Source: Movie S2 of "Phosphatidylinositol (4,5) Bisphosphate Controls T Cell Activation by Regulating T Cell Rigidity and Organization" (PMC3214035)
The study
The authors film primary mouse T cells meeting antigen-presenting cells (APCs) and ask where and when the lipid PIP2 is made in the T cell, and what changing it does to T cell activation. PIP2 is made by PIP5K enzymes, which exist as several isoforms.

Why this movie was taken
It is part of the basic description of where each PIP5K isoform is found. A 5C.C7 TCR transgenic T cell, retrovirally transduced with GFP-tagged PIP5K β, meets a CH27 B cell lymphoma APC with 10 µM MCC agonist peptide, at 37°C. According to the paper, movies show DIC (cell shape) on top and, below, a top-down maximum projection of the GFP fluorescence (21 planes, 1 µm apart) in false colour, blue low to red high. The two sample frames look grey, DIC-like only, so it is unsure whether this file includes the fluorescence panel. Cells are not labelled. One frame every 20 s, played at 2 frames per second; 35 frames, no clock seen. No scale bar is stated.

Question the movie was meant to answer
Where in the T cell is PIP5K β found over time as it meets an APC, and what does the T cell's shape do?

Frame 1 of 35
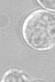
The system is a T cell searching for antigen on a B cell. When the 5C.C7 receptor recognises MCC peptide on the MHC class II of a CH27 cell, T cells are known to stop crawling, raise calcium, build actin against the partner and spread into a flat immunological synapse. PIP2 at the plasma membrane feeds this response: PLCγ cleaves it into IP3 and diacylglycerol, PI3K converts it to PIP3, and it anchors actin regulators and ERM proteins to the membrane. PIP5Ks replace it, so where PIP5Kβ sits could decide where PIP2 is renewed, whether at the synapse or at the rear (the uropod).

At the start, no T cell–APC contact can be identified with confidence. The large, round cell with grainy cytoplasm is probably a CH27 cell; its exposed membrane is smoothly curved, with no partner flattening it, although it lies against another cell above. The cell at the lower edge has a more uneven, broken outline, as expected of a motile T cell with an active cortex, but it is cut off and its identity is a guess. Only transmitted-light contrast is visible here, so this frame shows shape and cannot locate PIP5Kβ.

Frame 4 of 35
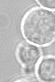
The probable T cell has reached the CH27 cell and is beginning to couple to it. The smaller cell, which matches the irregular one at the lower edge, came up with a pointed front, touched the CH27 cell by frame 3 (about 40 s), and 20 s later pressed a broader front along its underside, with a shoulder extending around the curve. In T cells, TCR and LFA-1 engagement drives Arp2/3-dependent actin spreading like this within the first minute, using PIP2 both as a PLCγ substrate and as an actin regulator. Signalling itself is not visible, so adhesion alone could also explain the widening.

The T cell stays polarised, narrowing away from the contact to a small knob that is probably a uropod, a second candidate site for PIP5Kβ. A smooth, round neighbour also moved up and now presses on its flank. Passive drift may therefore have helped deliver the cells, and that contact may deform the T cell. PIP5Kβ remains unlocated.

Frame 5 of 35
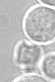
The T cell is losing its tapered, crawling shape, but it is not pressing harder on the CH27 cell: its body now stands slightly back from it. Within 20 s it has become broad and almost square, with a slightly concave front and a shoulder still reaching past the contact edge. The single boundary the two cells shared 20 s ago has split into two rims over much of the front, and the T cell's body lies about a tenth of a CH27 diameter farther from the APC. The first grip is probably loosening, perhaps held by a thin lamella or one edge of the front. The CH27 cell stays round, so it is the T cell that deforms. In other T cell work, TCR signalling through Rac lowers ERM phosphorylation and leaves cells without a uropod (PMC2928276); a softer cortex of that kind could help, but nothing here reports it.

The rear has widened too, and the small knob is no longer distinct; only a dark strip remains toward the large cell below. My uropod reading is therefore weaker: the tail may have retracted, or the knob may have been squeezed or hidden as that cell moved closer. Crowding from below and from the flank explains the square shape at least as well as spreading driven by TCR signalling. PIP5Kβ remains unlocated.

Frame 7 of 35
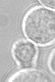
The T cell has nearly let go of the CH27 cell and then taken hold again, and now appears to bridge two large cells. Over the first 20 s its broad front shrank to a blunt point whose rim was separate from the CH27 edge, touching it at most at the tip, while its far side pushed out between the lower large cell and the flank neighbour. By 20 s later the body had rounded up and met the CH27 cell again along a short, tight face with one shared boundary, and a thick neck ended broadly on the lower cell.

First contact was thus tentative and did not lead straight to a synapse. Reshaping this fast suggests that actin growth and myosin contraction are still competing, before a stable contact locks polarity. The flank neighbour has moved away and the square outline is gone, so crowding probably explained much of that shape. The neck could be an adherent uropod or a second front on another APC; shape alone cannot decide, and PIP5Kβ remains unlocated.

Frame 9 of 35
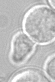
The T cell has committed to one partner and is spreading over the CH27 cell, this time without being pushed. In the first 20 s its neck let go of the lower cell and shortened to a stub, while the contact with the CH27 cell lengthened up the curve. The grainy interior of the CH27 cell turned about 10° in the same direction, so part of the T cell's climb is the couple rolling together; the rest is real extension of the upper edge, because the lower edge moved little relative to the APC. By 40 s that face is about half as long again, and the body tapers from it to a blunt, rounded rear. Medium now separates the T cell from its other neighbours, so crowding cannot explain this spread. Actin growth at the contact edges, helped by LFA-1 adhesion, probably does.

The neck's release as the contact grew favours an adherent rear over a second synapse, though a brief, failed one is possible. Myosin II contraction probably pulled it free; cells drifting apart could have helped. The boundary has also straightened slightly, so the CH27 cell may now be yielding too. The wedge shape restores a clear front and rear, but PIP5Kβ cannot be placed at either.

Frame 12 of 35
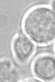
The T cell is now holding its synapse-like contact rather than remaking it, and is drawing its body up behind it. Over 60 s the broad face on the CH27 cell persists with little net growth, while the long wedge becomes a shorter teardrop. By 40 s a rounded, grainy mass, possibly the nucleus, lies close to the APC, with a narrower rear behind it; by 60 s that rear has shortened to a blunt cone. Myosin II contraction of the rear against an anchored front would do this, and such anchoring is expected when TCR signalling and LFA-1 adhesion persist.

The CH27 membrane is straighter along the contact, which strengthens the idea that the APC is yielding too. The T cell's outer lip may be a thin lamella, but the boundary there is too blurred to be sure.

Crowding is again possible: the small round neighbour has closed to a narrow gap along the flank and another cell has arrived near the rear, so both could help shape the cone. PIP5Kβ remains unlocated.

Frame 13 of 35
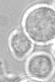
The T cell keeps its grip on the CH27 cell while its rear goes on drawing in. Over these 20 s the contact face stays about the same length, but the cone behind it becomes a blunter, rounder end and the grainy body stays close to the APC. The cell that had arrived near the rear has backed away, yet the rear has not re-extended, so that neighbour was probably not what shortened it. Continued cortical contraction behind an anchored front fits better.

The whole T cell has also moved slightly around the CH27 curve, without peeling off. The grainy interior of the CH27 cell turned about 5° the same way, nearly as far as the lower contact corner moved, so the two cells mostly rolled as one unit and the contact did not need to slide. Being able to turn together is what firm adhesion would give. The small round neighbour moved the same way around the APC and now lies against, or almost against, the T cell's lower flank, so its push may have rolled the couple. PIP5Kβ remains unlocated.

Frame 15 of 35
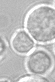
The T cell has lost its tail and settled into a rounded cell on the CH27 cell, as T cells are known to do when TCR signalling and calcium halt crawling. The blunt cone became a smooth, round rear within 20 s, while the small round neighbour stood clear of it, so this rounding was not caused by pressure from that cell. Cortical tension, with actin and myosin no longer holding a rear, probably drove it.

By 40 s the contact is a straight, sharply edged face, and the previously blurred outer lip meets the CH27 cell at a distinct corner. The CH27 membrane is flattened there too, so both cells now yield, which suggests firmer adhesion.

The neighbour then returned and met the lower flank, where the T cell's edge is now straight. This late facet is probably passive compression, though overlapping halos may exaggerate it. With no distinct uropod left, shape no longer marks a rear site for PIP5Kβ.

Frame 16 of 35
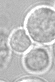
The T cell is holding its synapse-like contact while it slides a little way around the CH27 cell. The contact face keeps roughly its length, but the T cell has swung about 6° up the partner's curve without peeling off, and its rear stays round with no new uropod. The grainy interior of the CH27 cell turned by 2° at most, so this step is mainly movement of the T cell over the APC surface. This fits a T cell that has stopped crawling, held by TCR and LFA-1 while its contact can still slide.

The small round neighbour moved with the T cell in the same direction, so a push from it is the simplest cause of the swing. Their shared straight facet persists even though the neighbour has come clear of the large cell below. My passive-compression reading is therefore weaker: with less squeezing from below, mild adhesion between the two probably helps, as activated lymphocytes often stick together. The neighbour, similar in size, may be another T cell.

A poorly focused cell has also reached the T cell's outer side, so later flattening there may be crowding. PIP5Kβ remains unlocated.

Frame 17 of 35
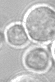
The T cell stays coupled to the CH27 cell while its other contacts fall away, so the APC is now its only clear partner. Its lower flank has parted from the small neighbour and the straight facet there has rounded up within 20 s. Any adhesion between those two was therefore weak, and the earlier compression reading regains ground over my mild-adhesion one. The poorly focused outer cell has backed off too, and the T cell's rear is still rounded, which points to its own cortical tension.

The T cell also moved about 10° farther up the CH27 curve while the neighbour stayed behind, so a continuing push cannot explain this whole step. The CH27 cell may have turned with it, but its interior changed too much to settle how far; sliding after release from compression, drift and residual crawling also remain possible. The contact keeps its flattened upper part, but its lower corner has rounded and the CH27 membrane curves more there. The interface is probably remodelling, though a focus change could exaggerate this. PIP5Kβ remains unlocated.

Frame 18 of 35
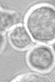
The T cell and the CH27 cell have drawn into a flat interface again, so the rounding of its lower corner was a passing adjustment or a focus effect, not the start of detachment. Within 20 s the contact has become a straight face of about the same length, with the CH27 membrane flattened along all of it and turning sharply at its lower end. The T cell is now roughly D-shaped, its rear still rounded with no uropod.

Persistent TCR and LFA-1 adhesion, backed by actin at the interface, could hold both membranes flat like this. However, a large, poorly focused cell has just arrived against the T cell's outer side, where the edge is now more angular. The T cell has also moved about 6° back down, away from the newcomer and toward the small neighbour, and the CH27 cell's grainy interior turned about 8° the same way. The couple therefore rocked back as one unit, with little or no slip at the contact, which suggests a firm mechanical link. A push from the newcomer could explain the rocking and part of the flattening; if it leaves and the face stays straight, adhesion is the better explanation. PIP5Kβ remains unlocated.

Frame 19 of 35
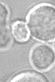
The T cell stays joined to the CH27 cell, but their flat interface has not held. Within 20 s the contact has shortened by about a third, entirely from its lower end: the upper corner has hardly moved while the lower margin drew away from the small neighbour. The T cell now meets the APC along a rounded face, without a clear dent in the CH27 cell. Retraction of the lower lip by a contracting cortex could produce this; so could the T cell rising and showing a narrower slice of itself.

The second reading deserves weight, because the T cell's edge contrast has inverted, as if it changed height or focus. Its smaller outline is therefore not good evidence of shrinkage, and the shorter contact may be partly apparent too. The lower large cell shows a similar change.

The large newcomer no longer presses from above, although its blurred edge still lies close to the T cell's outer flank. Losing the straight face as that pressure eased favours compression over adhesion alone for the previous flattening. There is still no distinct uropod, and PIP5Kβ remains unlocated.

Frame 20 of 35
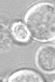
The T cell keeps its grip on the CH27 cell, and the rounded face of 20 s ago has relaxed into a straighter, oblique one of about the same length. The T cell has barely moved, so this is local remodelling of the interface rather than sliding, although a slight shift of the CH27 cell toward it could contribute. Persistent TCR and LFA-1 adhesion probably keeps the two membranes together while actin at the contact rearranges.

The small neighbour has moved well away, so it cannot be shaping this face. The large outer cell has blurred and lost its clear outline, probably by changing height, and no longer visibly presses on the T cell. Adhesion alone may therefore be enough to flatten the contact, and I leaned too far toward compression in the last note.

The T cell's thicker edge and nested inner rings suggest that it is now farther from focus, so its finer outline is unreliable. It shows no distinct uropod, and PIP5Kβ remains unlocated.

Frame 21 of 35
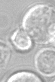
The T cell stays attached to the CH27 cell while the two swing together, and its body takes a pear shape whose narrower end joins the APC. Within 20 s its lower side moved about 12° down the partner's curve, and the CH27 cell's grainy interior appears to have turned by a similar angle in the same direction. The T cell therefore probably kept its place on the APC surface rather than shifting its grip. Its shoulder facing the APC now merges with the CH27 edge without the sharp border of 20 s ago, while its lower side bulges as a rounded lobe. The lost border could mean that the membranes are tightly apposed, or that the T cell overlaps the APC in depth; its fading inner rings suggest that its height or focus changed.

Actin-driven re-extension at an adherent front could produce the taper, but so could drag on a cell tethered there by LFA-1 and TCR bonds while the APC turns. Another cell now presses on or overlaps the CH27 cell's far side, so a push from it is a plausible cause of the turn. The lobe is a rounded rear rather than a clear uropod, and PIP5Kβ remains unlocated.

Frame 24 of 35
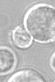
The T cell has pulled its narrow front back into the body and re-formed a broad, flat face on the CH27 cell. At 20 s the front was a small grainy lobe set off by a notch; by 40 s it had merged into a compact oval with a short, oblique contact. By 60 s that face is longer and the two membranes follow one straight boundary with a distinct lower corner. The small neighbour has left and medium surrounds the T cell's free side, so pressure from these cells cannot explain the flattening. TCR and LFA-1 adhesion, with actin re-expanding against the APC, probably does, while cortical tension keeps the rear round.

The sharp border returned as focus improved, so the merged edge in my last note was probably overlap in depth rather than tight apposition; focus may also exaggerate the lengthening. The conjugate has survived repeated remodelling, as expected of durable adhesion. No uropod has reappeared, and PIP5Kβ remains unlocated.

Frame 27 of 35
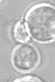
The T cell is consolidating its attachment, turning from an oval body with a broad contact into a low cap along the CH27 cell. In the first 20 s the face lengthened and straightened while the outline became sharp-cornered; nearly all the new contact was added at the upper end, and the lower corner stayed within a few degrees of where it was. The CH27 cell's interior turned by only about 4°, so this is spreading more than rolling. Over the next 40 s the face stayed long while the T cell dipped and rose again by a few degrees, at first with the APC turning the same way. By 60 s the body behind the contact looks thinner. Actin spreading at the contact rim with a yielding cortex would produce this. Still, the T cell's thicker edge and outer halo suggest a focus or height change, so some of the thinning and lengthening may be apparent.

A neighbouring cell moved in beneath the T cell, looked drawn out toward its far side at 40 s, then rounded up and kept only a narrow contact. Its push may explain the final rise, but pressure from below should bulge the T cell outward, not thin it, so adhesion explains the flat face better. The CH27 side also remains flattened. No uropod has returned, and PIP5Kβ remains unlocated.

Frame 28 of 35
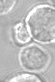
The T cell is loosening the upper end of its grip while the rest of its contact holds, so the consolidation I described in the last note was not stable. Within 20 s its upper corner has drawn back from the CH27 cell into a thick, curled lobe with a notch behind it. Its lower corner has stayed in place on the APC and the CH27 interior hardly turned, so this is a local change at one lip rather than movement of the whole cell. Local actin retraction with cortical contraction could produce it; so could membrane ruffling, or the lip tilting out of focus. The CH27 membrane stays flattened along the remaining face, which argues against wholesale detachment.

The neighbour below has moved sideways, from under the T cell to under its corner with the CH27 cell, and has become angular, with a blunt point toward that corner. It may be an active cell probing the APC, or simply be squeezed against the large cell below. PIP5Kβ remains unlocated.

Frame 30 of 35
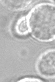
The T cell has regained its upper grip, so the loosening in my last note was a brief local adjustment rather than the start of detachment. In the first 20 s the curled lobe smoothed back into a fuller body while the CH27 face stayed straight, although a blurred gap remained at the upper corner. By 40 s that corner meets the APC again and the T cell is a compact half-oval, on a face of about the same length that now slightly dents the CH27 cell. Actin re-extension at the lip, with TCR and LFA-1 adhesion holding the rest, probably did this, but its thick edge and inner ring suggest a height change that could exaggerate both the closure and the smaller body.

The T cell also rose about 11° around the CH27 curve in the second 20 s, after the lower neighbour had left and against the large cell closing in from above, so neither push explains this. The APC's interior seems to have turned the same way by about half as much or more, so rolling of the couple probably accounts for much of the rise, with residual crawling or sliding for the rest. No uropod has returned, and PIP5Kβ remains unlocated.

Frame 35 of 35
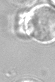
The T cell ends the movie spread along the CH27 cell as a thin cap. Within 20 s its contact lengthened rapidly up the partner's curve while its lower corner held, and a broad bulge appeared on the CH27 side along much of the interface. By 60 s the body was a narrow crescent about half as deep as before and moulded to the APC, while the cell below had moved off, so pressure from that side did not flatten it. Actin spreading at the contact rim, with TCR and LFA-1 adhesion and a yielding cortex, probably did, though the large cell above came close early on and could have helped.

By 40 s the bulge had narrowed to a point and the interface was uneven; from 60 s a rounded patch lay toward the lower end on the CH27 side and persisted, and over the last 40 s the T cell's outer edge broke into lobes. Ruffles or blebs, with a protrusion pressing into the APC, could explain this. The T cell riding over or under the APC's edge is equally plausible, since thick halos suggest it is out of focus and the bulge appeared all at once.

The couple survived to the end without a distinct uropod returning. Shape thus supports durable but restless adhesion; without fluorescence, this file cannot show where PIP5Kβ was.

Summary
A T cell that recognises MCC peptide on a CH27 cell is known to stop crawling and use TCR signalling, LFA-1 adhesion and actin to build a synapse. PIP2, renewed by PIP5Ks, supplies PLCγ and anchors actin regulators at the membrane. Here the probable T cell touched the CH27 cell by 40 s and gripped it more broadly at 60 s, but stood back at 80–100 s with little or no tight contact. At 120 s it re-engaged while bridging to a second large cell, then released that cell and spread as a wedge by 160 s. Its rear shortened by 220 s and was round by 260 s, probably through actomyosin contraction. From 300 to 460 s it stayed attached while the couple rocked and the contact repeatedly flattened, rounded and tapered. The contact spread at its upper end by 480 s; the upper lip withdrew at 540 s and was regained by 580 s. The T cell ended at 680 s as a thin, lobed cap. TCR signalling was not visible, and neighbours and focus changes influenced several shapes.

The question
The movie answers the question partly: it shows shape but not PIP5Kβ. No frame contains fluorescence, so enrichment at the synapse, rear or whole membrane cannot be judged, and shape cannot stand in for it. In neutrophil-like cells PIP5Kβ goes to the uropod (PMC3757496), so a rear site is a fair expectation that this file cannot test. The T cell's shape course is fairly clear. A tapered cell touches, backs off and re-engages (frames 3–7), becomes a wedge with a broad front and narrow rear (frames 9–12), loses that rear (frames 13–14), then keeps a changing contact without a distinct uropod (frames 15–30) and ends as a cap (frames 31–35). Cell identity is inferred from size and behaviour, and the late outlines are partly out of focus. The matching GFP projection is needed to locate PIP5Kβ.

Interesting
1. The T cell and CH27 cell often turned as one unit. In several 20 s steps (frames 7–8, 12–13, 17–18 and probably 20–21) the APC's grainy interior turned 5–14° with the T cell, so much of the apparent sliding is the couple rocking on a firm link. Yet in frames 15–16 the T cell moved with almost no APC rotation, and between frames 9 and 31 it rose from about 45° below the APC's midline to level with it, with at least part of this as slip or spreading. Adhesion may be strong moment to moment but renewable over minutes, through LFA-1 turnover. I am fairly sure of the joint turning, less of the slip. Imaging couples with marked APC membrane and LFA-1, with and without blockade, would test it.

2. The T cell nearly let go after first contact, then briefly bridged two large cells and released one (frames 5–9). The bridge could be an adherent uropod pulling free or a failed second synapse. I slightly favour the uropod. Calcium, F-actin and uropod markers, with some APCs lacking peptide, would separate these and show whether signalling began at the first or the second grip.

3. As the T cell thinned, a broad bulge appeared on the CH27 side within 20 s and narrowed to a rounded patch while the T cell's outer edge became lobed (frames 31–35). It could be an invasive protrusion, blebbing or simply overlap in depth. My confidence is low. Two-colour membrane imaging in 3D, with Arp2/3 or myosin II inhibition, would distinguish them.

